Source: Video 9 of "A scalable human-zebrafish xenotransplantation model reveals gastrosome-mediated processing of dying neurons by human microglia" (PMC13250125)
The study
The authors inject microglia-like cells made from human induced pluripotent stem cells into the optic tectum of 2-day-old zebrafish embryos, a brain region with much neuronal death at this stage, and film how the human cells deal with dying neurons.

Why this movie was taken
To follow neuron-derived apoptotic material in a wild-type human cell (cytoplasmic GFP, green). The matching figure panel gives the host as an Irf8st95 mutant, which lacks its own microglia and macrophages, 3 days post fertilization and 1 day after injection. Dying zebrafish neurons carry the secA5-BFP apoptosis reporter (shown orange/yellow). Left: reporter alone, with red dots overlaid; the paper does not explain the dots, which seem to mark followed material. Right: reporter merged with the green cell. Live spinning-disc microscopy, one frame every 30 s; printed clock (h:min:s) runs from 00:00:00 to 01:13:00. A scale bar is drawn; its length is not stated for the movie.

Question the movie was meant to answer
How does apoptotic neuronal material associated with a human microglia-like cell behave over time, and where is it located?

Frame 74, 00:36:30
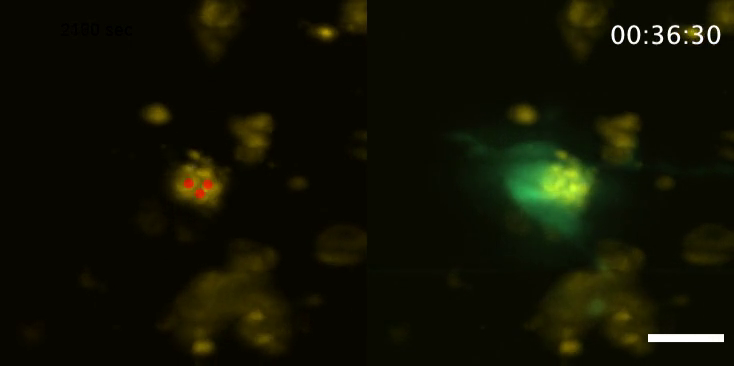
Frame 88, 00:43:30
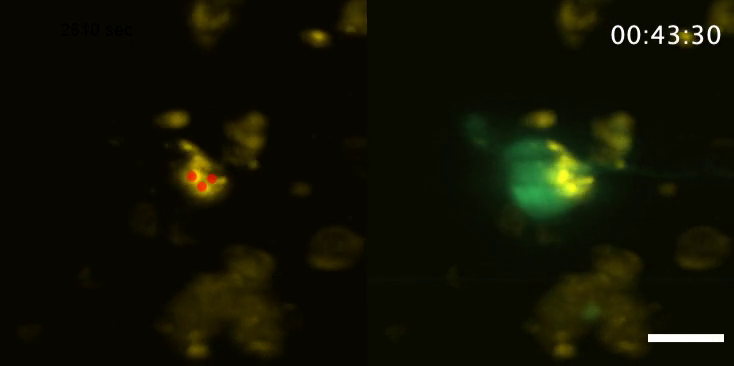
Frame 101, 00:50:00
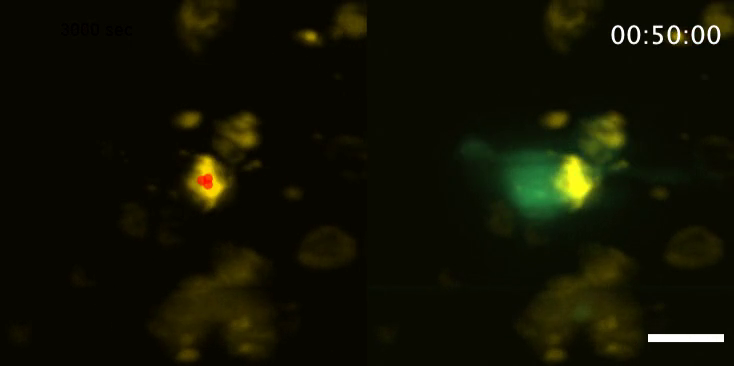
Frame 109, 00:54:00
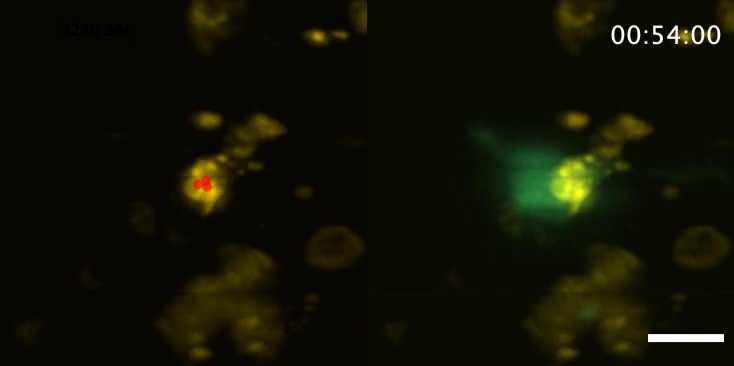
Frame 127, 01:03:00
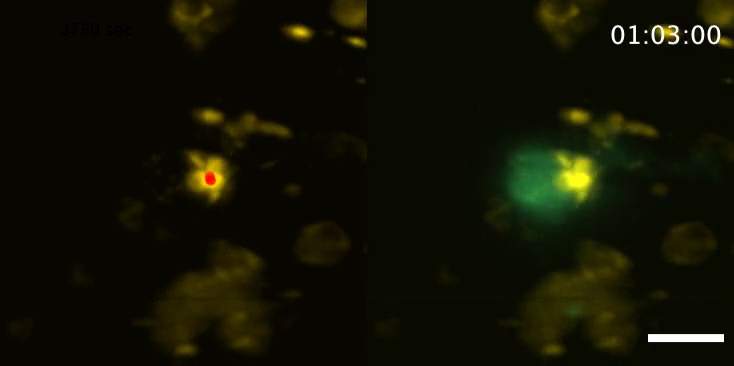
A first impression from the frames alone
Apoptotic cargo converges in two abrupt steps onto one lasting hub, after earlier reversible docking. Seen: pairs of bodies dock and part (13:30-14:30, 18:30, 24:30-28:00). They pack into a tighter triangle around 32:00-33:30, hold it for about 15 min, then close onto one site around 48:00-50:00. After that they loosen only briefly and nearly coincide from 01:09:30. Outside corpses do not share these moves. Established: zebrafish microglia collect phagocytic cargo in one large compartment, the gastrosome, and phagosomes can move along microtubules. Inference: the human cell may build a gastrosome-like hub in a fish brain. The plateau between the steps suggests a switch, such as a change in motor balance or tethering, rather than steady inward transport. Fusion is not resolved because stacking in depth looks the same.

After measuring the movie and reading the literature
Eaten debris gathers, but not in two steps
In the one cell filmed, pieces of dead fish neuron associated with a human microglia-like cell draw together and to one side over an hour, as the authors report, but two abrupt steps onto a lasting hub are not borne out by the signal beneath the tracking dots.

What cannot be tested comes first. This is one cell in one movie, shown in 2D, with no membrane marker. Three-dimensional contact, fusion, gastrosome identity and any motor or tethering switch are all untested. None of the four other movies viewed follows several internal bodies.

A human microglia-like cell in a fish brain carries several pieces of dead neuron. The first reader saw them converge in two abrupt steps onto a lasting hub. The overlaid dots do behave nearly so: mean separation is 25 px at 28-32 min, 15 px at 33.5-48, 6 px at 50-53 and 3.6 px at the end.

The signal beneath the dots tells a less orderly story. Step 1 is a recovery: the dots had been 14-15 px apart earlier and sprang apart by 16 px from 26.5 min. Across step 2, dot-free area and radius change by only 0-5%. The signal is a single peak in 3 of 3 frames at 50-51 min, when it is most saturated, but peaks at least 15 px apart return in 14 of 18 frames at 53-61.5 min. The dots are never that far apart in those frames. A brief pile-up, or a turn in depth, fits better than a latch.

Some measurements favour the first reader. Two dot pairs never part again after 49-54 min. The radius of the brightest pixels falls at step 1 and then stays flat. The dot plateau is unusual against smooth-trend surrogates (2.7%), although the second drop is not (18%). A stricter peak threshold also makes the late mass look tight. The switch therefore remains possible at about 7%.

What survives is progressive, fluctuating compaction, with the cargo moving from near the cell centre to one side: 2-6 px off-centre at 9-18 min, 35 px at the end. Early contact is reversible in projection: one peak in 18 of 18 frames at 9-18 min, then two or more in 8 of 8 at 28-32 min, with saturation a caveat for the first. Bright cargo overlaps the GFP mask by 98-100% early but 52% at the end, so its final location is uncertain.

The source paper already reports this convergence as 'progressive intracellular aggregation', consistent with a gastrosome. Fig. 3A shows two time points, the second among the tightest of the movie. No kinetics were found in the figures and supplements opened. Pauses and reversals of single phagosomes are known in macrophages.

Verdict: convergence in this cell is confirmed and already published; the lasting two-step switch is not supported.

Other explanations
1. True two-step switch in transport or tethering: about 7%. For: dot plateau (surrogate p 0.027), radius plateau, two pairs that do not part again. Against: step 1 undoes an expansion; second drop p 0.18; area factor 0.96-1.00 across step 2; peaks re-separate in 14 of 18 frames; one cell.
2. Cluster rotation or stacking in depth contributing at 48-51 min: about 50%, compatible with the best explanation. For: transient brightening and single peak, then re-separation. Against: no depth data, so inferred only.
3. Fusion into one compartment by the end: about 15%. For: dots coincide; peak count falls to 1.6. Against: two or more peaks in 4 of 8 last frames. No membrane marker or content-mixing test.
4. Bleaching, drift, scaling as main cause: about 5%. In-cell signal falls only to about 0.76; no repeated frames (minimum frame difference 1.7). Outside windows, crude because corpses drift through: the lower one does not contract (41.6 to 53.4 px); the upper-right one dips once at step 1 (21.3 to 17.0 px), then widens to 25.4. The dip is against calling step 1 wholly private to the cell. Saturation does affect peak counts.

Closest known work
Nearest: PMC13250125, the source (opened): same cell and same convergence, gastrosome as the authors' reading. What is left as new is only the fluctuation in this one cell, a minor kinetic detail.
PMC5719076 (opened in passages): macrophage bead phagosomes; 1 um ones reverse often, 2 um ones pause at length, 3 um ones move persistently. Same: stop-and-go motion. Differs: beads, transport to the nucleus, not mutual packing.
PMC9674339 (opened in passages): zebrafish microglia carry phagosomes to the soma, where lysosomes fuse with them. Differs: host microglia; no mutual convergence in passages read.
PMC4553390, PMC6426713 (opened in passages): zebrafish microglial phagosomes and late endosome-lysosome fusion; no step kinetics in passages read.
Villani et al. 2019 (gastrosome), cited by the source, was not returned by search and not opened; it may already show such dynamics.

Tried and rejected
Tests the two-step claim needs and that cannot be run: 3D tracks, membrane marker, more cells, motor inhibition. Tests run: dot fit (5), dot-free area and radius (18), peak separation at three prominences (31), saturation, GFP overlap and docking episodes (32), surrogates (18), outside windows (31).
Shifting territories of a real image with the dots predicted a large loss of half-maximum area (1151 to 338 px), but over-predicted step 1 too, so it is not used. Positive control: peak separation detects the visible 28-32 min spread and closing (32.9 to 22.7 px). At 50-53 min the peaks themselves are close (6.9 px), which favours a real brief pile-up. Overlapping dots are fitted less reliably (median residual 34 px). My earlier wording that most shrinkage occurs during the pause holds for area>60 only (2446 to 1916 px) and is dropped as a main argument.

